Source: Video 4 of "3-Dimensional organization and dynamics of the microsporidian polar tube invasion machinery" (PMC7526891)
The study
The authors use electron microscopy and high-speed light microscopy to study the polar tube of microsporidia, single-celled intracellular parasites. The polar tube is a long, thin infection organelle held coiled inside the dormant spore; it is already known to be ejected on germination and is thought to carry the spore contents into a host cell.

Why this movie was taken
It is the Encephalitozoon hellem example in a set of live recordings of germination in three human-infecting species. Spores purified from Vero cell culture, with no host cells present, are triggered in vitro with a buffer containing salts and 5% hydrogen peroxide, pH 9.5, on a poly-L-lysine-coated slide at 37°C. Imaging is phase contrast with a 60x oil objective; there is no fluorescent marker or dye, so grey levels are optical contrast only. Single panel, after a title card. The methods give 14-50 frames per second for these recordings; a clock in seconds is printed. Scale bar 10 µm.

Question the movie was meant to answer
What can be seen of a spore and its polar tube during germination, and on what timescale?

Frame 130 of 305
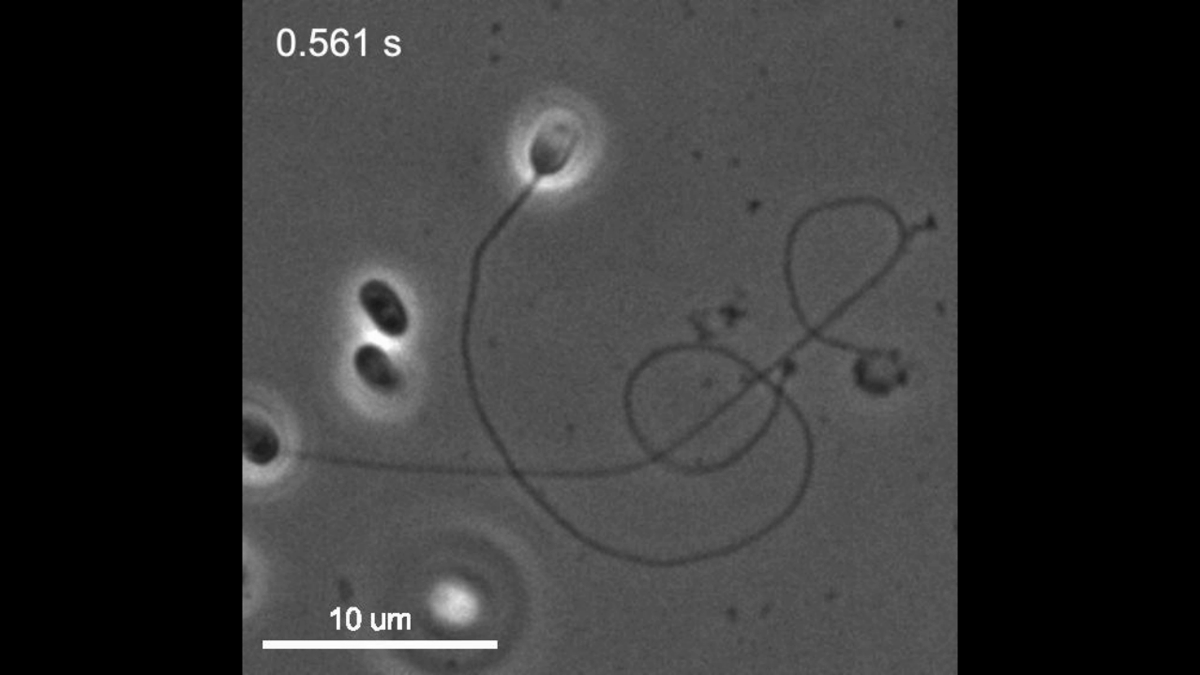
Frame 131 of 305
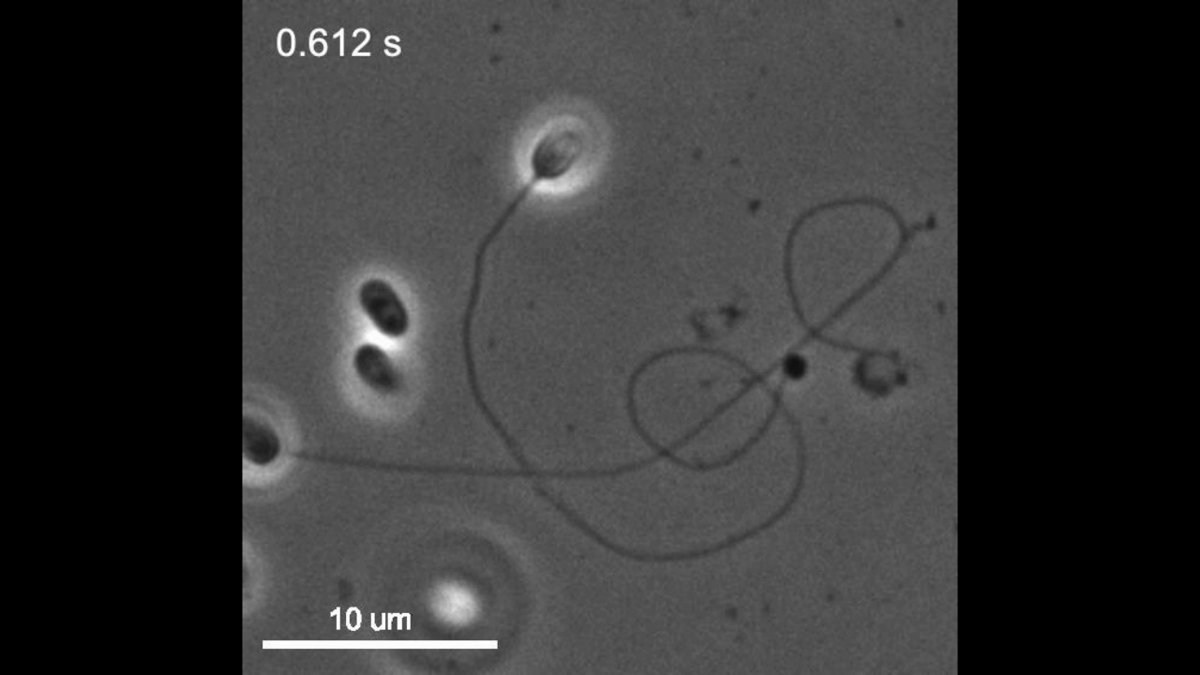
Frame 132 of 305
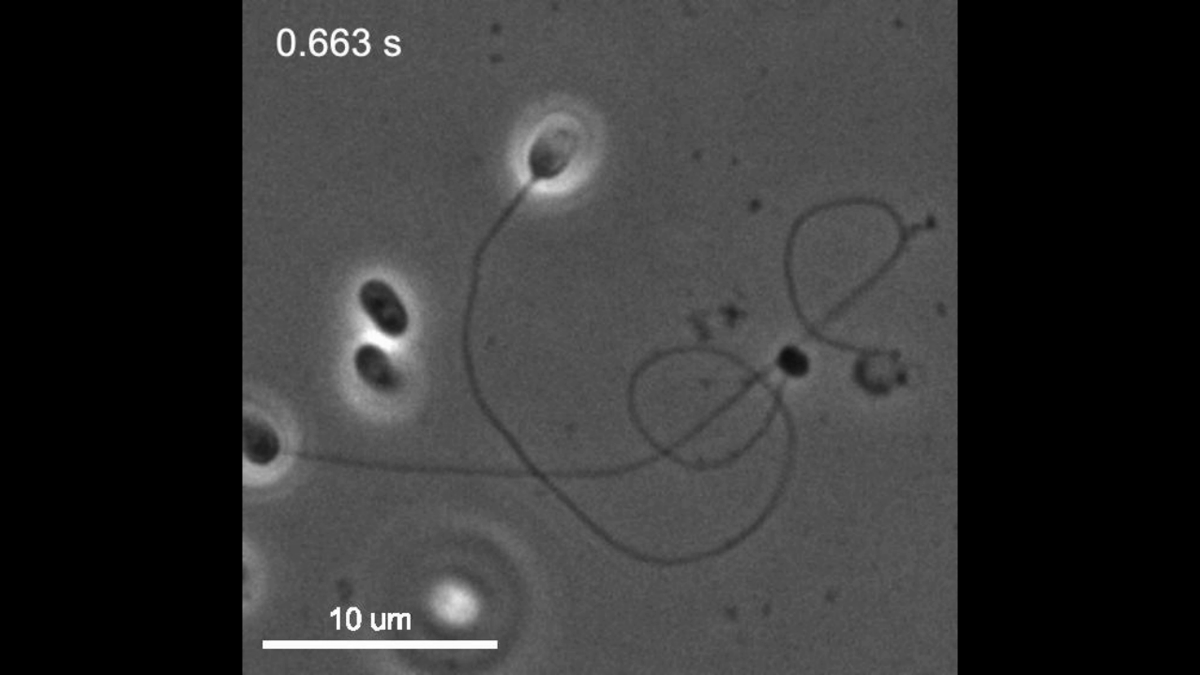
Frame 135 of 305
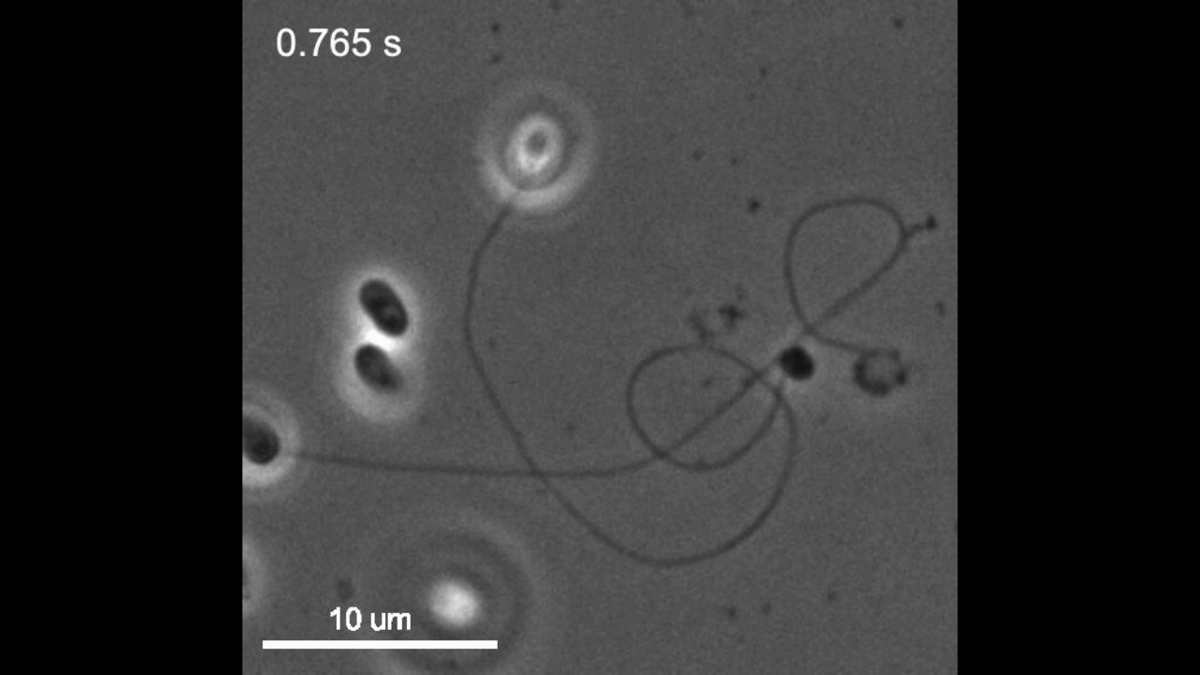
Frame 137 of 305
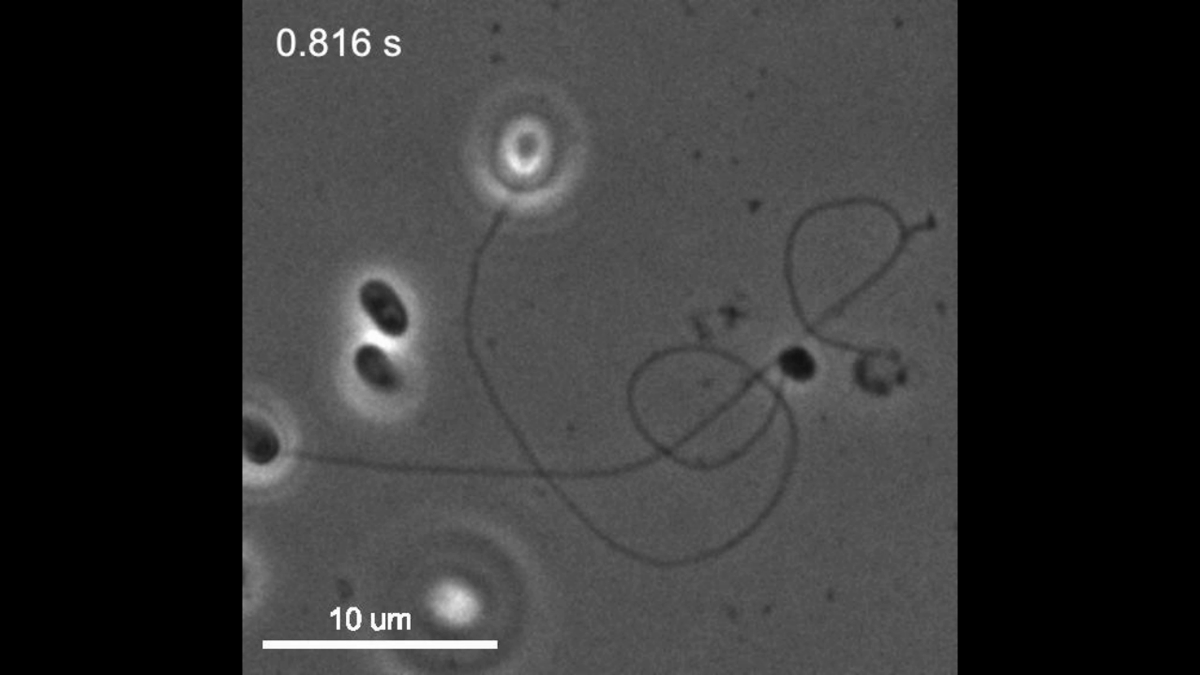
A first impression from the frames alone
About 1 µm³ of presumed cargo passes a very narrow tube in about 0.15-0.2 s, without the spore visibly shrinking. Seen: the tip body grows from about 0.6 µm (0.561 s) to about 1.25 µm mean diameter by 0.714-0.765 s and about 1.5 µm by 0.969 s. The oval outline of the spore does not visibly shrink from 0.561 to 0.663 s, while the body gains most of its early volume. Derived: if round, the body ends near 1.8 µm³, a large part of the outer volume of a neighbouring spore (about 3 µm³ if 2.5 by 1.5 µm). A 53 µm tube that is 0.1 µm wide holds only about 0.4 µm³. Inference: either something refills the spore as fast as cargo leaves, such as water entering or a swelling posterior vacuole, or much of the body's volume is water taken up outside. Refilling would need roughly 5 µm³/s, about 0.5 µm/s averaged over the spore surface. The tube must also carry flow at hundreds of µm/s or widen temporarily.

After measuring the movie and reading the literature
Parasite cargo balloons out while spore looks unshrunken
In one firing microsporidian a dark blob of roughly 1 cubic micrometre (if round) appears at the tube tip within about 0.15 s while the spore's flat outline does not shrink, but the picture cannot say whether the volume came from water refilling the spore, a hidden dent, cargo already in the tube, or swelling outside.

Not testable here: dry mass, spore depth and tube bore. The cause of the pattern is therefore open.

Microsporidia fire a long tube and push their living contents, the sporoplasm, through it. The first reader noticed a body forming at the tube tip in about 0.2 s while the spore did not seem to shrink.

For 0.561-0.714 s this is right, in the one S4 event. The body grows from 0.63 to 1.25 µm diameter, or 0.13 to 1.03 µm³ if round, and reaches 1.65 µm³ by 0.969 s. The spore outline gives 3.59-3.87 µm³ at 0.561 s and 3.67-4.31 at 0.714 s. Artificially shrinking the first image by 4% or 8% gives 3.2-3.3 or 2.8-3.0, so an even loss of the delivered volume would have shown. After 0.765 s the spore leaves focus.

A fast body appears in 3 of 3 other complete events. The outline was calibrated in one of them, S5, and again did not fall. S3 shows about 5% less area after delivery and S6 is confounded by darkening. One incomplete firing (S8) shows no body.

The reader's choice between refilling and outside water is too narrow. An outline is not a volume: germinated A. algerae spores lose about 3.3 µm³ and 88% are dented. A dent facing the lens would escape my control. Whether E. hellem dents is unknown. The tube is also not fixed at 0.1 µm: in other species cargo-filled tubes reach 190-205 nm, and a 53 µm tube at 190 nm would hold 1.5 µm³. Evidence for tube emptying is mixed: clear in S5, in 2 of 4 segments of S4, and contrary in S6, where the tube pales before the body appears.

Outside water has some support. Growth is fast then slower in 4 of 4 events, with paling in 3 of 4, though not in S4. The S3 body reaches 8.2 µm³, near a whole dormant spore. Flattening could inflate this. Spore darkening is not evidence of delivery, since it occurs in incomplete firings too.

The source paper states the size mismatch and shows the event in Fig 4a, but Figs 4, 6, S1, S6, S9 and S10 plot no cargo volume or spore size during delivery. The nearest work, Chang et al. 2024, already treats displaced volume. What remains is one live E. hellem curve: a useful illustration of a known problem.

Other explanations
1. Spore refilled by water or vacuole swelling at about 5 µm³/s (first reader). For: outline stable under a working control; water influx and vacuole swelling are established. Against: the measured vacuole gain is only about 0.35 µm³ in A. algerae. Interior darkening does not prove refilling by delivery, since spores also darken in incomplete firings without delivery (S10 Fig). About 0.4 that it supplies more than half.

2. Inward dent hidden along the viewing axis. For: germinated A. algerae spores average 5.52 against 8.78 µm³, 88% buckled. Against: not shown for E. hellem; those authors say other species may not buckle. My control tests only uniform shrinkage, not dents. About 0.3 for a major share.

3. Water uptake outside. For: enlargement with paling in 3 of 4 events, S3 size. Against: S4 body does not pale, and the first 0.1 s shows the darkest body. About 0.6 that it contributes after 0.714 s; about 0.2 that it dominates before.

4. Cargo pre-stored in a widened tube. For: S5 and half of S4 segments; published bores. Against: S6 and the other S4 segments. About 0.45 for a major share.

5. Body flattened or optically inflated. Threshold gives about ±15% at the end; unknown depth adds more. It cannot create a more than tenfold rise.

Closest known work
Nearest: PMC10942582 (Chang et al., eLife 2024), opened, checks. Same problem: how cargo is pushed through the tube and what volume is displaced. It gives spore volume before and after (8.78 to 5.52 µm³), vacuole expansion (0.35 µm³), buckling or bubble formation as sources. Differs: A. algerae, fixed spores, a volume LOSS, no live tip-body volume in the passages read. What is left as new: a live E. hellem tip-body size curve beside a calibrated, non-shrinking outline, from one event.

PMC10931468 (PLoS Biol 2024), opened, a check. V. necatrix tubes 60-190 nm, cargo-filled above and empty below 120 nm, about fourfold tube volume. Differs: static, another species.

PMC10865828 (mBio 2024), opened, a check. N. bombycis tubes 80-110 nm empty, 120-205 nm with vesicles; vacuole and plasma membrane remain in the coat; sporoplasm 1.96 to 2.97 µm by about 10 min. Differs: minutes, not sub-second.

PMC10381864 (review, J Fungi 2023), opened, a check. Water influx, aquaporins, vacuole swelling, tube 100 to 600 nm; D2O inhibition is in its reference list only.

PMC5531513 (N. bombycis aquaporin): search listing only, a check, not opened.

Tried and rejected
- First shrinkage control gave no output; a simpler version ran.
- Integrated body darkness as a mass proxy (84.5 to 107 while volume rises 1.03 to 1.65): rejected, phase contrast saturates. S4 minimum grey 14-18 throughout, so no paling.
- S5 outline without removing the tube stub fell 3.23 to about 3.1 µm². With the stub removed, area is 3.02 just before the body and 3.04-3.14 over the next frames (2.67 to 2.71-2.83 at the stricter threshold); 4% shrink control gives 2.75 and 2.45. Part of the rise comes from the spore darkening, which could hide a small loss.
- S3 spore: darkening confound until about 2.1 s, then 5.5 to about 5.2 µm² (-5%), against the reading.
- S6 spore: area at fixed threshold rises as it darkens; later fall comes with the spore drifting or defocusing.
- S6 tube: darkness falls 224 to 95 BEFORE the body appears, then rises to 114-138, against tube emptying.
- S4 loop left and bottom drop only about 10% and partly recover, against.
- S3 tube: at empty-box level, not testable.
- Old-tube control in a check was misplaced; replaced in a check.
- Interior darkening as a sign of cargo leaving: dropped, also seen in incomplete firings.

